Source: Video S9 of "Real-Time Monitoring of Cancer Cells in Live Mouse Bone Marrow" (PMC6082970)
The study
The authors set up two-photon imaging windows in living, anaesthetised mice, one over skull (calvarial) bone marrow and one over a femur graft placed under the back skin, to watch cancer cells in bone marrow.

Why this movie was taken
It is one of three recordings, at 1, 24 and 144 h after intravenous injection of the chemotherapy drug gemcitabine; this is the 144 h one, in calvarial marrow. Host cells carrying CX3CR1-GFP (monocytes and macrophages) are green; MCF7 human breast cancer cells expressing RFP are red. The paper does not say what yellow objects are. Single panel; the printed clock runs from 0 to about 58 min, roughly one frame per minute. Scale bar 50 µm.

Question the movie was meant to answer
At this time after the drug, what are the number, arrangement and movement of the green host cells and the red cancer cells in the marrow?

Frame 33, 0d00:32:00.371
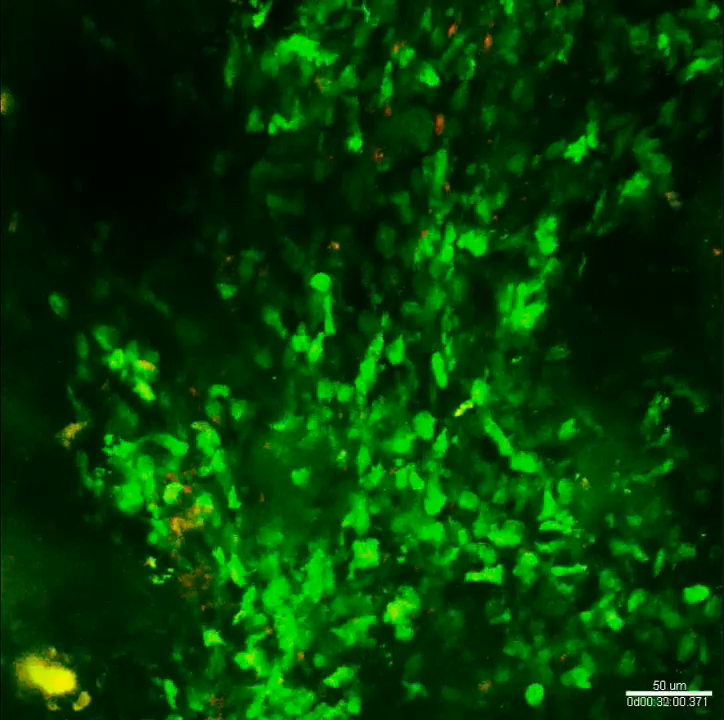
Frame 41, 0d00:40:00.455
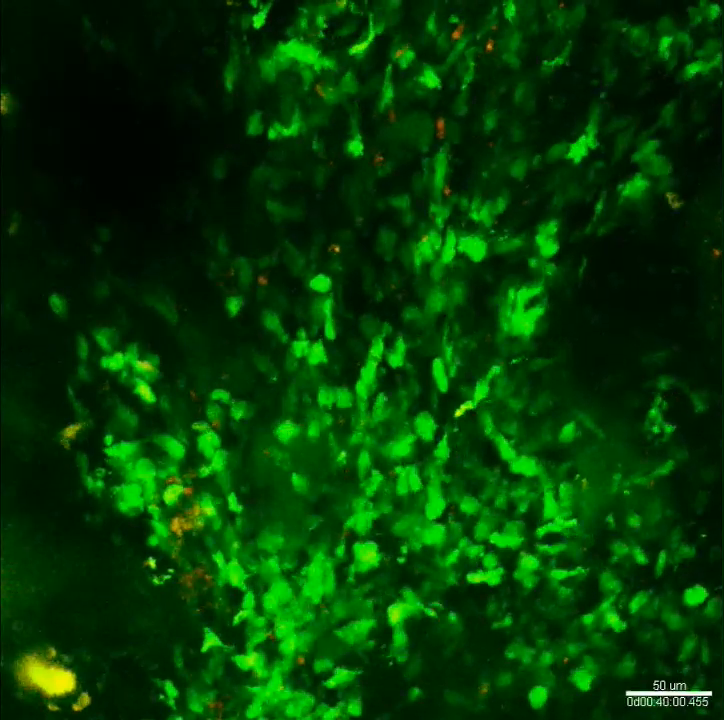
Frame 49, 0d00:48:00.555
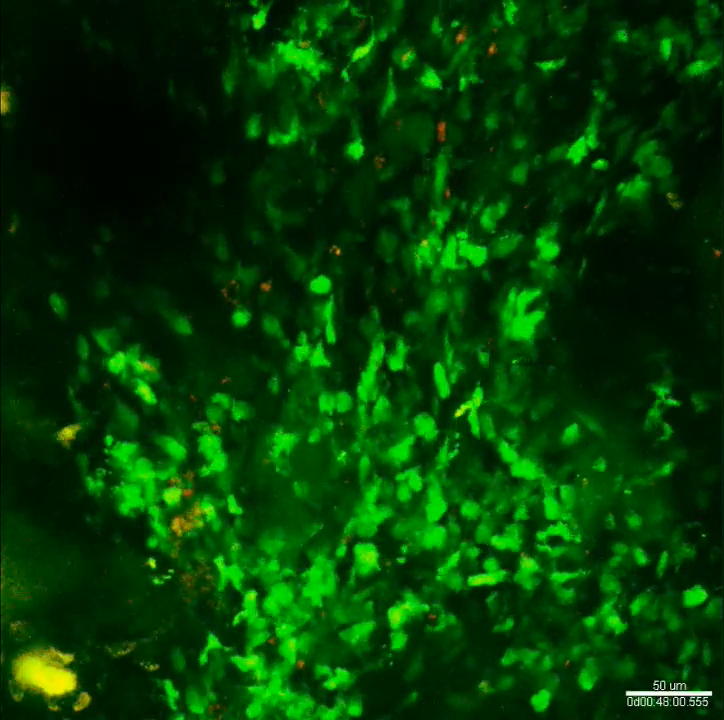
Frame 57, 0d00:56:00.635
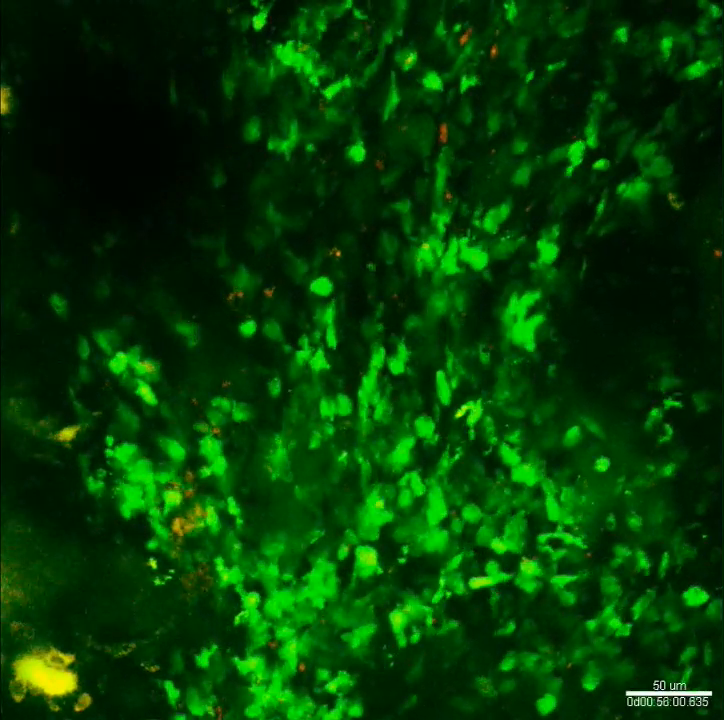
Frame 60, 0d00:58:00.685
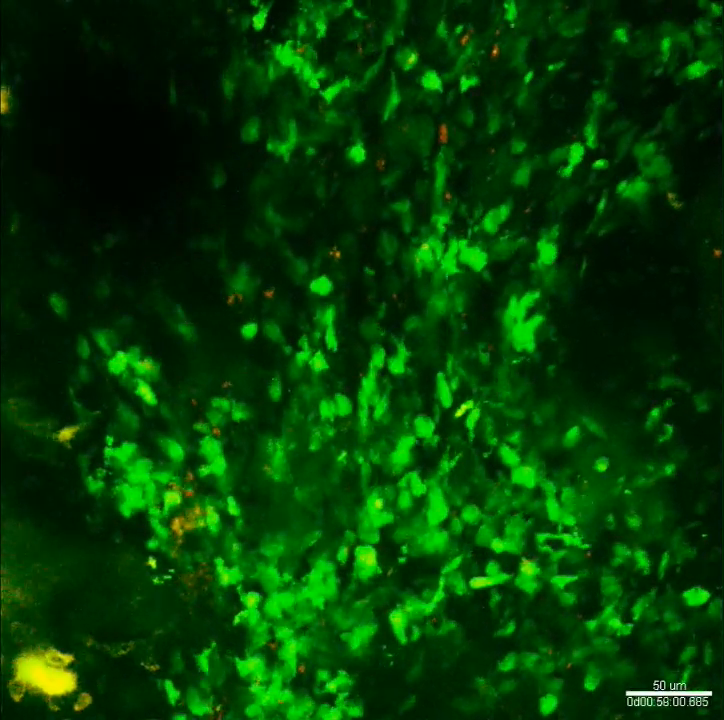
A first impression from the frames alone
A myeloid cell relocates by emptying its body through a hair-thin neck into a distal bulb. Seen: a thin curved CX3CR1-GFP process appears, gathers into a spindle, and sends a fine thread with a terminal bulb. The rear body then dims while the bulb fills, about 26 µm away between roughly 48 and 54 min. Known: leukocytes squeezing through tight spaces translocate this way. Inference: the cell is following a curved boundary such as a sinusoid wall or stromal slit. Almost all neighbours stay in place, so this is a rare behaviour in this field. A second cell rising into the plane as the first sinks is the main alternative.

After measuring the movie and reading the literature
One marrow cell seems to move through thread
In one movie of living mouse bone marrow, one green immune cell put out a thin thread with a small bulb, and over several minutes its parked body faded while the bulb grew into a new body about 26 micrometres away.

One event was examined, in one movie; none of the four other movies opened shows the whole sequence. What is seen holds up. At the upper edge of the marrow a thin curved green process advances (frames 33-40), gathers into a spindle by frame 45, and at frame 46 sends a thread from its lower tip. A bulb is on the thread at frame 47. Over frames 50-54 the spindle fades while the bulb grows into a compact body, and by frame 56 nothing remains behind.

After drift removal the spindle does not slide: its centre stays within about 1.5 pixels in frames 45-53 while its area halves, then vanishes. Between frames 49 and 56 its green signal falls from 45.8 to 2.7 thousand units and the front's rises from 6.8 to 38.1. The bodies are 25.6 µm apart and the bridge 2-3 µm wide.

The conservation test that the first reader asked for is passed only in part. In front we recover 82-86% of the spindle's signal but 60-65% of the whole with its tail. The front leads the rear by about two minutes, the frame-to-frame changes match poorly (r = -0.43), and in frames 50-53 one flank of the neck is as bright as the neck. Signal may leave the imaged depth, and the tail may feed the front, but neither was tested. The summed signal of a single apparent cell in Video 6 also swings widely.

I still favour one cell, at about 82%, chiefly because the new body began as a bulb on the old body's thread. A search for paired changes of this size found one hit in this movie, this event, though its thresholds were tuned to it. Two cells changing focus remain possible at about 12%.

That the cell was squeezed is less certain. No vessel, matrix or nucleus is labelled, and a cell in Video 6 becomes two-lobed and re-merges. Crossing a sinusoid is a guess, and so is any effect of the drug. The yellow tint is a property of very bright green pixels.

The source paper does not describe this cell; it plots mean migration length, about 5 µm at 144 h. The nearest known result is lymphocytes passing venule walls in an hourglass shape in live mice; monocytes squeeze in dense collagen, and confined leukocytes can hold the nucleus behind the front. What is left is a single, clear example of a known way of moving in a marrow CX3CR1 cell. Raw stacks with vessel and nuclear labels would decide it.

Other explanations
1. Two cells, one sinking as another rises: about 12%. For: front gains before the rear loses; 35-40% of total signal unaccounted for; a dim green patch lay at the front site before frame 45. Against: the front starts as a bulb on the thread from the rear and stays joined to it for about 8 frames.
2. One cell tilting or drifting through the focal plane: about 4%. For: slow drift of the field. Against: two control cells stay at 76-79 and 92-101 in frames 46-56; methods describe 30-50 µm stacks, though how this movie was projected is not stated.
3. Transfer of material between two cells, or fragmentation: about 1%. Against: nothing is seen behind after frame 56.
4. Compression or display artefact: about 1%. Against: smooth course over more than 20 frames; sampled maxima reach 241, none at 250 or above. Compressed highlights could still bias the sums.
5. Within the single-cell reading: one cell that stretches and retracts its rear with no obstacle, about 35-40%. For: the re-merging two-lobed cell in Video 6.

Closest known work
Nearest, PMC6581778 (opened, passages): lymphocytes crossing high endothelial venules in live mice take an hourglass shape and re-expand; pores average about 3 µm and stay open 3-4 min. Same: narrow waist, re-expansion, minutes, in vivo. Differs: lymphocytes, lymph node, labelled endothelium. Left as new: one example in a CX3CR1-GFP marrow cell with a stationary body and a front about 26 µm away.
PMC4848558 (opened, passages): human monocytes in dense collagen use Rho-dependent lobular squeezing. Same: cell class, squeezing. Differs: in vitro.
PMC12307229 (opened, passages): leukocytes in tight spaces hold the nucleus behind and an actin pool opens the path. Same: front ahead of a held body. Differs: mainly dendritic cells, artificial confinement, labelled nucleus and actin.
PMC6443987 (opened, passages): review of two-photon imaging of migrating CX3CR1-EGFP precursors in calvarial marrow. Same: cells and site. Differs: no neck in the passages read.
PMC4452517 and PMC10431918 (openings only, not opened): monocyte mobilisation from marrow; uropod detachment of neutrophils. Related, shape change not compared.

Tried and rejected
First front background (frames 43-45) was contaminated by a fading dim patch and gave negative values; replaced by frames 45-47. Red cargo left in the rear: rejected, red follows high green brightness across the field. First detector was unspecific in crowded movies; a second search was added, tuned to this event, so it measures rarity of a matching change, not of the neck. Gamma-corrected conservation gave the same answer for the spindle. Video 6's two-lobed cell: related form but re-merges, and its total signal swings from 23 to 8 thousand units, so not a second case; it also shows that summed signal of one apparent cell is not reliable in these files.

